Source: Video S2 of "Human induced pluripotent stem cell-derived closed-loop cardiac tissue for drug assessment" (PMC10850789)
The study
The authors plate human iPSC-derived cardiomyocytes as a monolayer in a PDMS well with a central pillar, forming a closed loop (iCT) in which a traveling wave (TW) of excitation can circulate. They compare tissues with and without a TW and test the tissue for drug assessment on a multi-electrode array (MEA).

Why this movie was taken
It shows a control tissue, without a TW, on day 6 of culture; a companion movie shows a TW tissue on the same day. Control tissues were chosen at random and any TW was stopped by exchanging the medium for 4°C medium. Cells should be 253G1 cardiomyocytes without a calcium sensor. It is a single panel; the red tint is not explained and is not described as a marker. The dark dots and lines are the MEA electrodes and their leads (8 × 8 array, 200 µm spacing, only part in view). No clock or scale bar is visible; frame interval and playback speed are not given. Unsure: the file could instead be the TW tissue (Video S3).

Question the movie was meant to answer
Does this tissue beat during the recording, and if so how often, and how does the motion appear across the field?

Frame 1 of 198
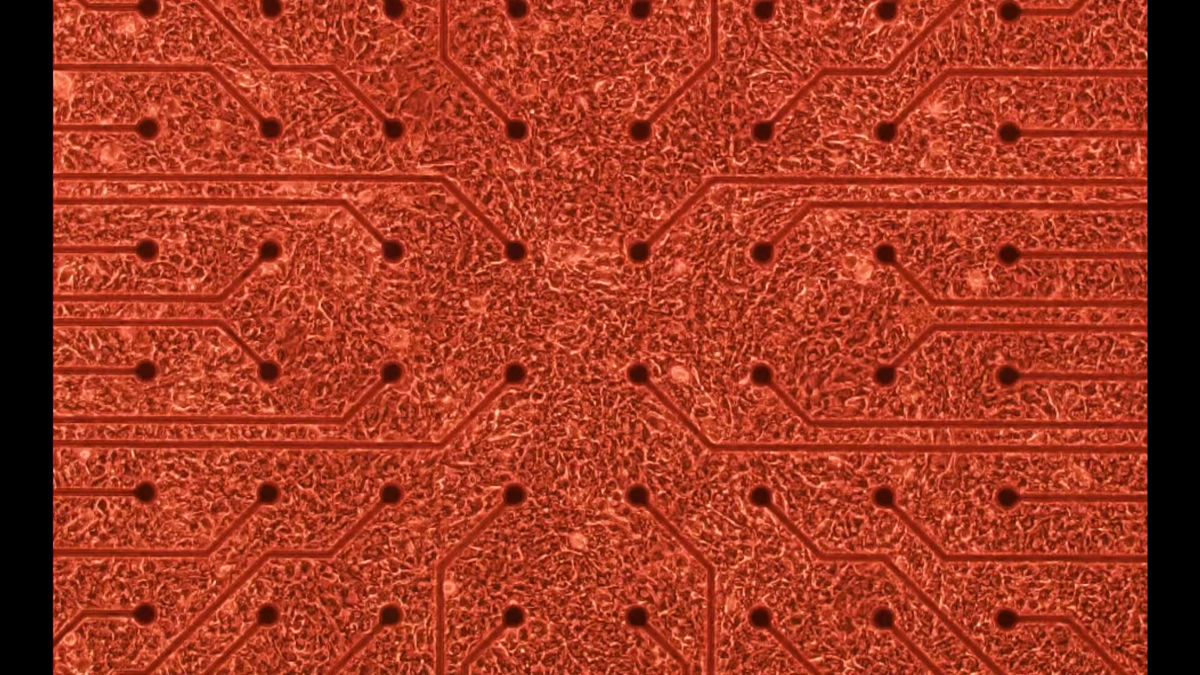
The tissue is a confluent sheet of human iPSC-derived cardiomyocytes, covering the electrodes and the gaps between them without a visible bare patch. From the 200 µm electrode spacing, the view spans roughly 1.8 mm of the sheet. In such cells generally, an action potential opens L-type calcium channels, calcium released from the sarcoplasmic reticulum drives the sarcomeres to shorten, and gap junctions pass the excitation to neighbours. Immature iPSC cardiomyocytes also fire spontaneously, so a sheet without a circulating wave can still beat at its own, usually slower, pacemaker rate. In a closed loop, a wave can instead re-enter tissue that has recovered and drive it at the rate of its circuit.

This sheet is probably the day 6 control, without that wave, so the movie tests whether intrinsic pacemaking makes it beat, how often, and whether the cells move together. Without a calcium sensor, contraction must be read from displacement of cell borders and texture against the fixed electrodes.

For now the sheet looks structurally intact: densely packed cells with bright, refractile edges, short locally aligned strands, and a few scattered rounded bodies, probably loosely attached or dying cells. One frame cannot distinguish rest from contraction, so this serves as the positional reference.

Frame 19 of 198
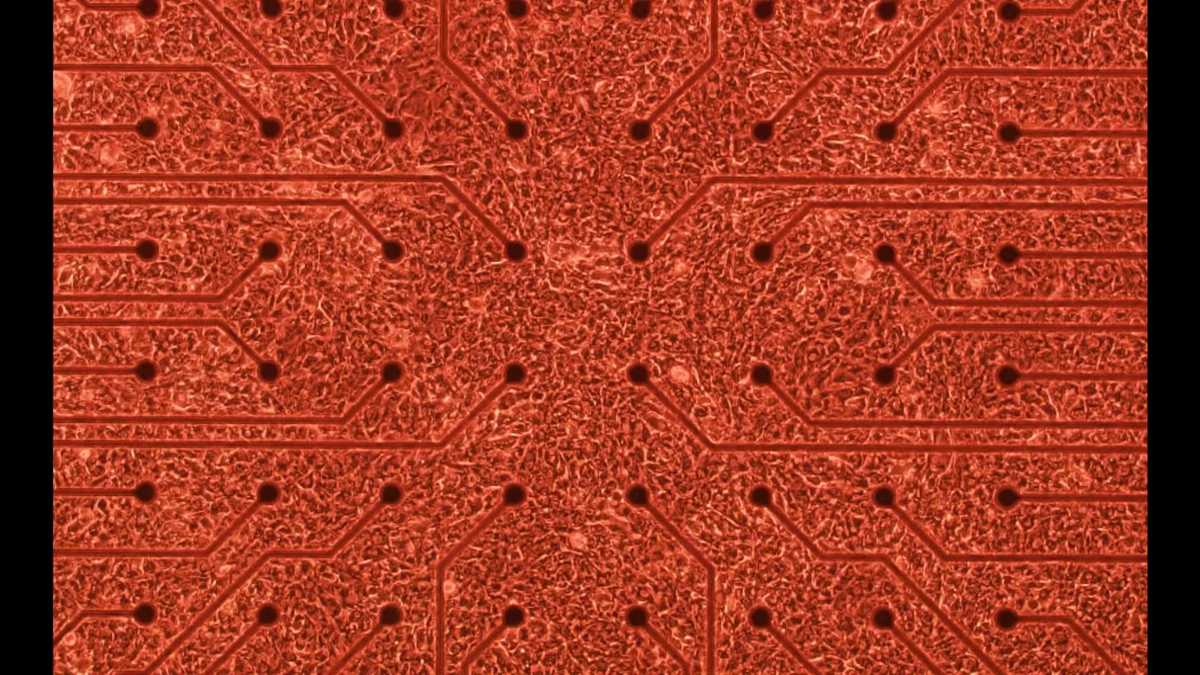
The sheet shows no contraction that I can distinguish over this interval. Cell borders, the aligned strands and the scattered bright, rounded bodies keep their places relative to the fixed electrodes from frame 1 to frame 19, and any differences in fine texture are no larger than frame-to-frame flicker. The cardiomyocytes are therefore most simply read as resting between beats, with cytosolic calcium probably low and the sarcomeres relaxed while pacemaker cells somewhere in the tissue drift back toward threshold.

A quiet stretch would suit a control sheet that relies on intrinsic pacemaking, but without a known frame interval it cannot be turned into a rate or used to exclude a circulating wave. Shortening too small to resolve is also possible, because cells held on all sides by neighbours and substrate pull largely isometrically. A very brief twitch could also fall between the frames examined, so this pause does not show that the tissue is silent.

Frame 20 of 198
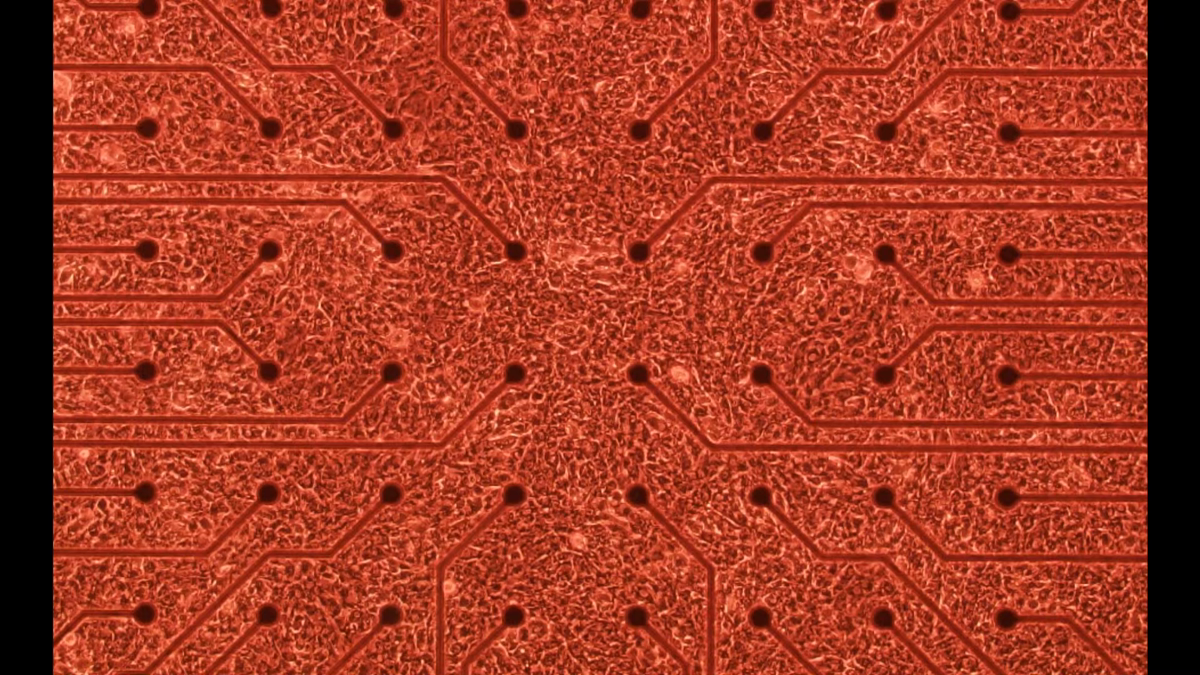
The cardiomyocyte sheet begins to contract. In this single-frame step cell borders across the whole field leave their resting places together, reaching about a third of the travel between rest and the largest shift their surroundings later allow, while the electrodes and leads stay fixed. The step is tiny, well under a micrometre for most cells, so it first shows as a change in fine border contrast, and the rounded body beside the lower central electrode hardly moves.

So sudden and shared a start is what an action potential arriving across the sheet would give: calcium released in every cell within a short time, troponin freed, and myosin pulling against neighbours and substrate. The excitation itself is inferred, because nothing here reports voltage or calcium. Left, centre and right start within about a frame of one another, so no direction of spread can be read yet.

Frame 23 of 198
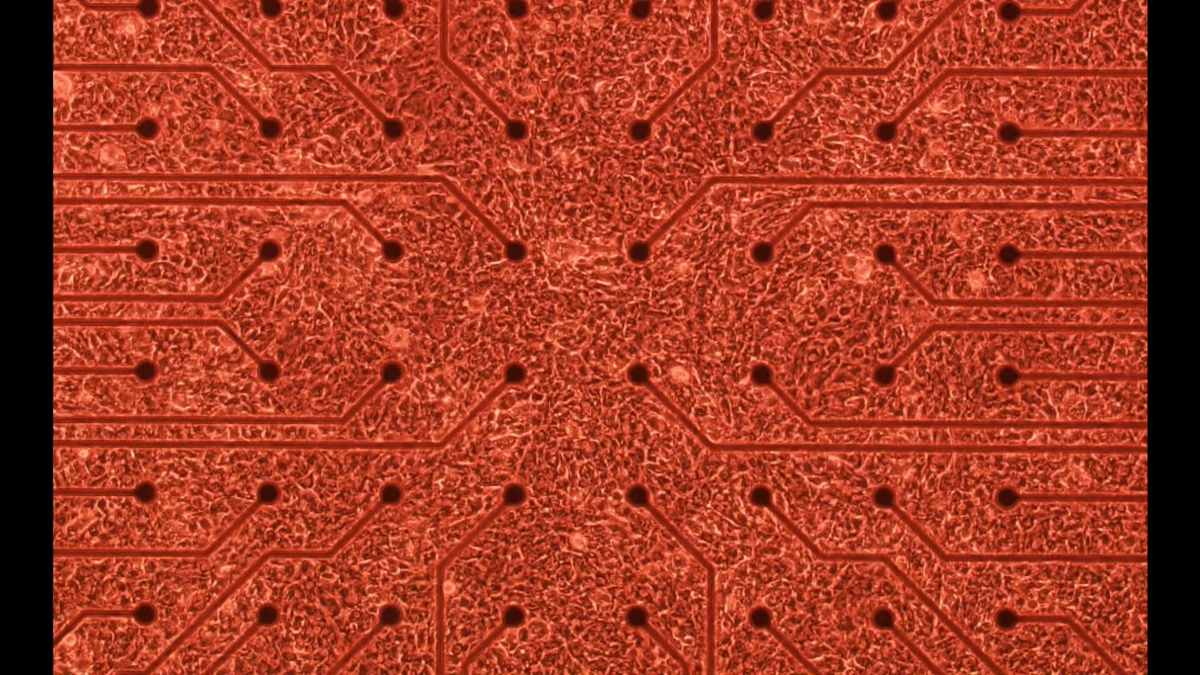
The cardiomyocytes complete most of their shortening, so frame 20 was the start of a beat. From frame 20 to 23 their displacement rises from about a third to nine-tenths of its full size, typically 0.7 µm and about 1.5 µm or more in the most mobile tenth, while the electrodes stay put. Most of the sheet passes half of its travel between frames 20 and 21.

The sheet does not shift as one block. Cells within roughly 50 µm of each other move together, but patches farther apart move in unrelated directions, so some areas shorten while the areas between them are stretched and the net travel is close to zero. Cells that develop more force, or develop it slightly earlier, probably pull weaker neighbours along in a sheet with no free edge in view. The rounded body beside the lower central electrode barely moves, which makes it a poor guide to the beat. In other iPSC-cardiomyocyte sheets, a spontaneous excitation likewise starts contraction at several sites as one nearly synchronous movement [PMC7511828].

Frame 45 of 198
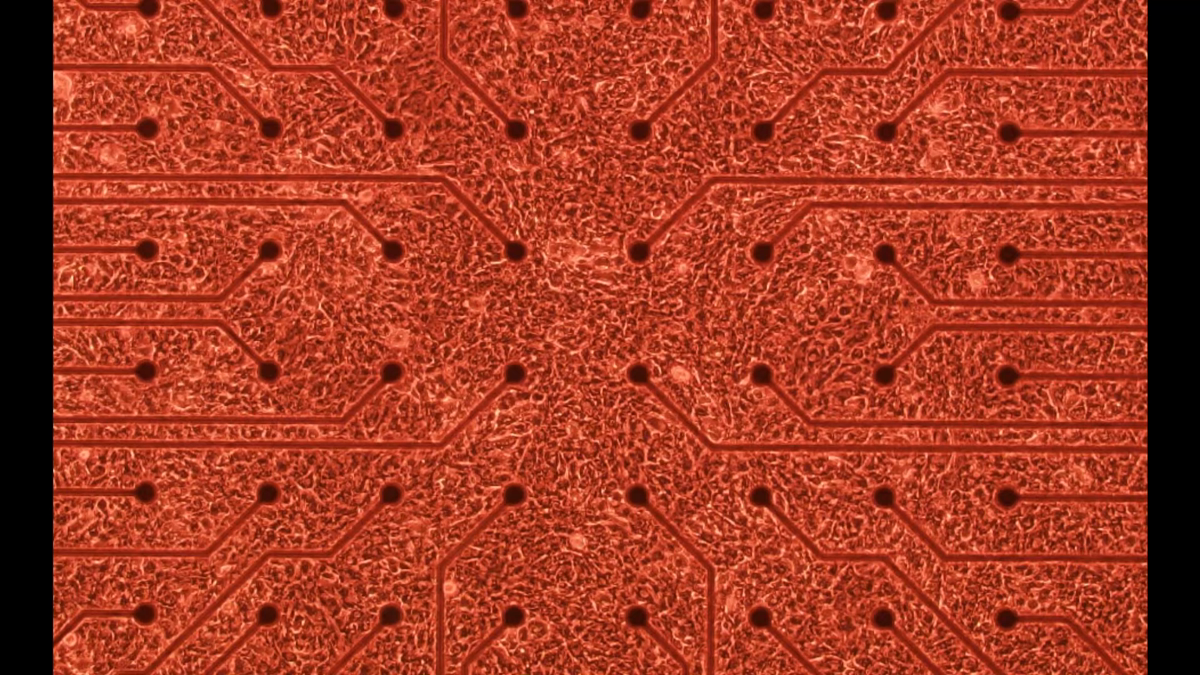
The cardiomyocytes reach full contraction, hold it, and start to relax. Displacement peaks at about frame 25, stays near its maximum until about frame 33, sags slowly to about 70% by frame 43, and then falls fast, to just over 40% at frame 45. At the peak most cells lie about 0.8 µm from rest, and those near the lower left-hand edge about 3 µm, while the electrodes have not moved.

A plateau many times longer than the rise probably reflects a long action potential and slow calcium removal, both usual in immature cardiomyocytes with little SERCA activity, and neither is reported here. Relaxation is less simultaneous than contraction: the cells among the left-hand electrodes pass half relaxation at about frame 44, those on the right not until about frame 46. Regional differences in calcium reuptake or action potential length could produce this, as could early relaxers being stretched by neighbours still pulling.

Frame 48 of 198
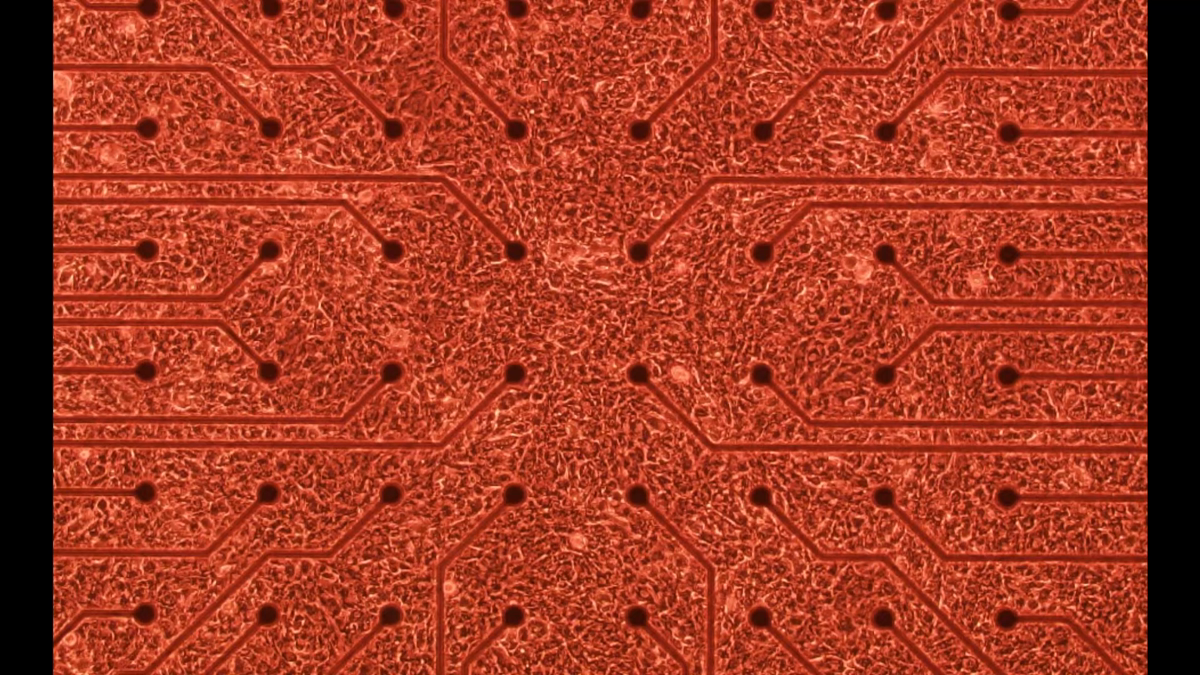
The cardiomyocytes are in the fast phase of relaxation. From frame 45 to 48 their borders slide back toward their resting places, and displacement drops from just over 40% to under 20% of the peak. The right-hand cells, which were lagging, now follow the left, so the whole field is close to rest.

Calcium is probably being pumped back into the sarcoplasmic reticulum and out of the cells, letting cross-bridges detach, while substrate and stretched neighbours recoil and pull the borders home. The return retraces the outward path, as it would if elastic elements stretched during the beat drive it. The softening of fine borders is therefore part of the movement. Measured between half-contraction and half-relaxation, this beat lasted about 24 frames, though without a frame interval that cannot be turned into milliseconds.

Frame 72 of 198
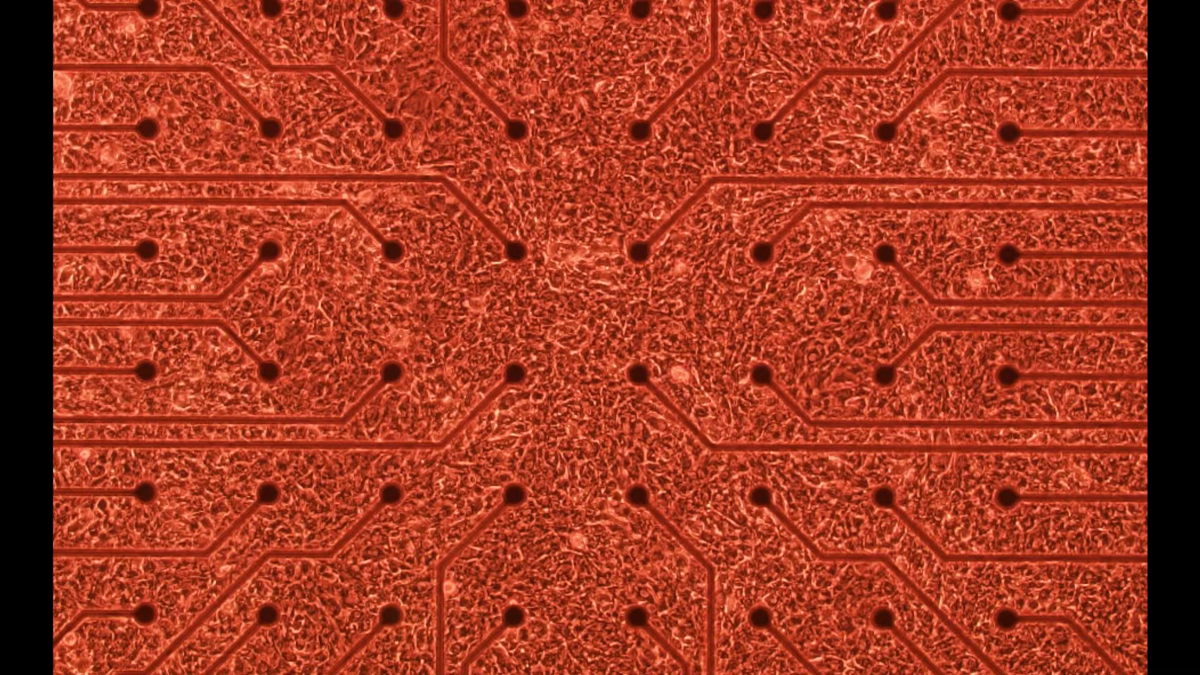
The cardiomyocyte sheet finishes relaxing slowly and comes to rest. From frame 48 to 72 the remaining displacement, just under a fifth of the peak, shrinks to about a twentieth by frame 60 and is no longer measurable by about frame 70. No new contraction starts.

Relaxation thus has two phases, a fast recoil and then a long tail. The tail could be residual calcium being cleared slowly, as is common in immature cells with a sparse sarcoplasmic reticulum, or viscous creep of cells and matrix; displacement alone cannot separate them. The cells return to the places they held before the beat, so the contraction was fully reversible, without contracture or detachment. The sheet is now in a real diastole following a recorded beat, and pacemaker cells somewhere in the tissue are probably depolarizing toward threshold.

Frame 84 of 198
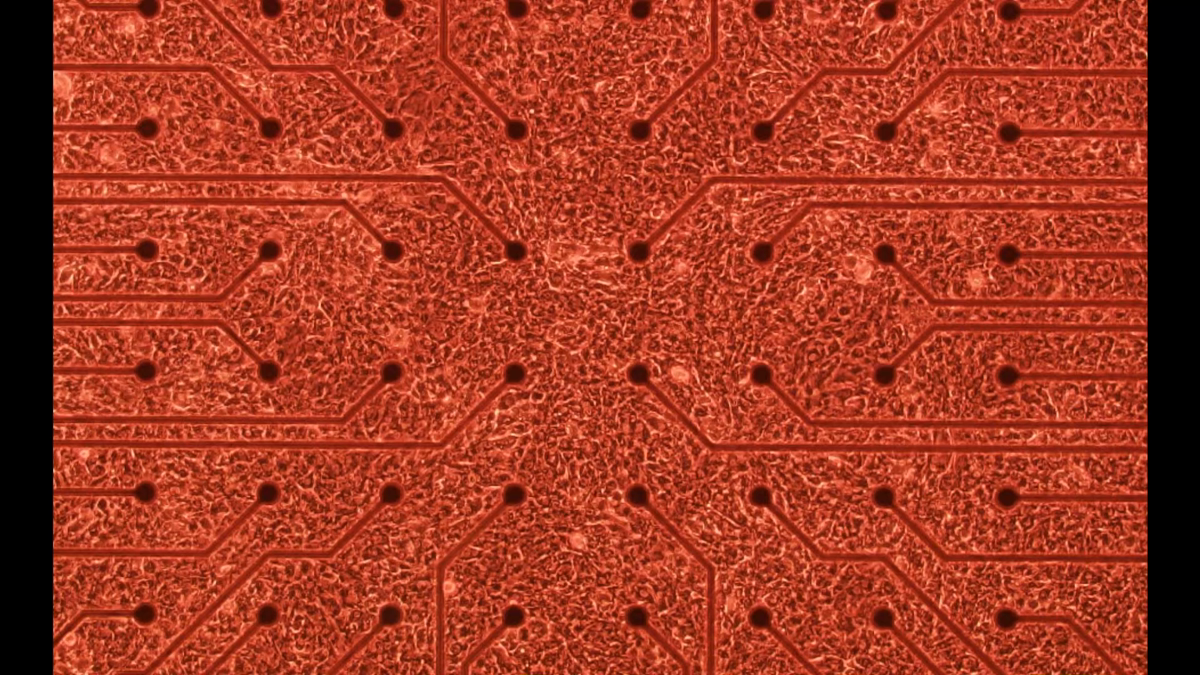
The cardiomyocyte sheet rests until frame 83 and then begins a second contraction. From frame 72 to 83 the cells hold their resting places. At frame 84 borders across the field move together to about a quarter of full displacement, in the directions they took during the first beat.

The first beat began at frame 20, so the two starts are 64 frames apart. Contraction occupied under half of that cycle and the rest was slow recoil and true rest. A long quiet phase ending abruptly fits excitation fired by a slow pacemaker and carried quickly through gap junctions. A circulating wave would usually leave little rest between passes: in rings of iPSC cardiomyocytes, re-entrant waves ran at 2 to 3 Hz without long pauses, while rings without a wave beat at about 0.2 Hz [PMC7070090]. The pacemaker is not visible, and one interval is not yet a rhythm.

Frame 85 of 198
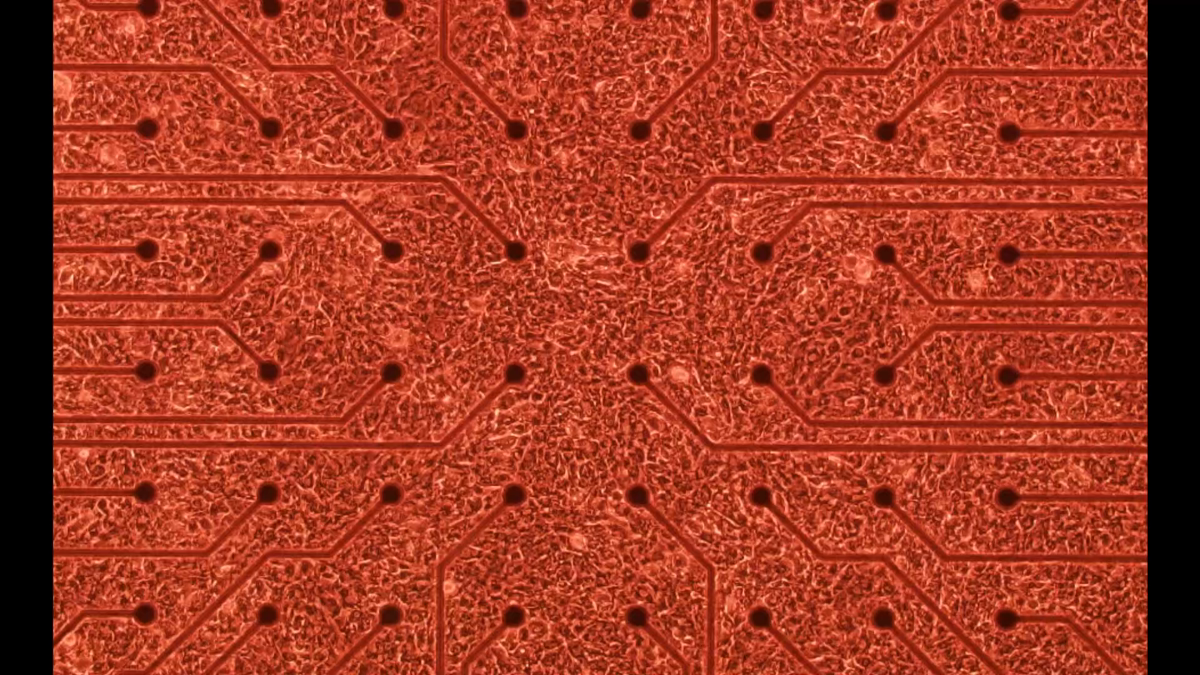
The second contraction of the cardiomyocyte sheet is under way. In this single frame displacement doubles, from about a quarter to just over half of its full size. Borders among the central and lower electrodes travel with those on the left and right, so the change in fine border contrast here is mostly real movement, somewhat sharpened by a compression refresh.

Half of the sheet's travel is complete only one to two frames after the cells left rest. Recruitment over the whole 1.8 mm in so short a time means excitation crosses it quickly compared with the frame interval. In iPSC-cardiomyocyte rings without a wave, excitation travels at about 6 cm/s [PMC7070090] and would cover this distance in about 30 ms. No origin or direction can be resolved. The sheet as a whole has contracted twice, so it is beating.

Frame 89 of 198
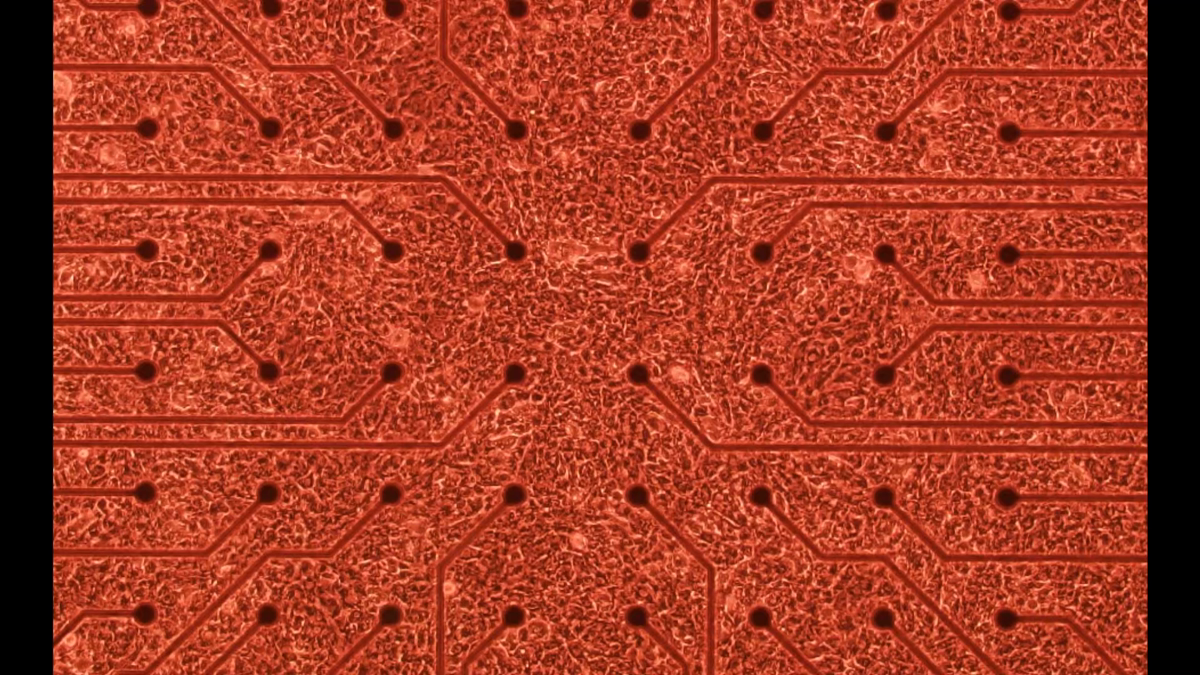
The cardiomyocytes reach full contraction in the second beat. From frame 85 to 89 displacement climbs from about half to its maximum, and the resulting pattern nearly duplicates the first beat: each patch moves in the same direction by the same amount. The pale, spread patch between the upper central electrodes is displaced by nearly 2 µm, while the rounded body beside the lower central electrode moves only about 0.3 µm.

Such repeatability means the directions are fixed by the tissue, probably by how strands are aligned, how strongly each cell pulls and where it is anchored, rather than by chance in each excitation. Because neighbouring regions pull against one another, movement stays small even though most cells are probably active, and a still cell may simply sit where opposing pulls balance. Whether the pale patch contracts or is only towed by its neighbours cannot be told from displacement.

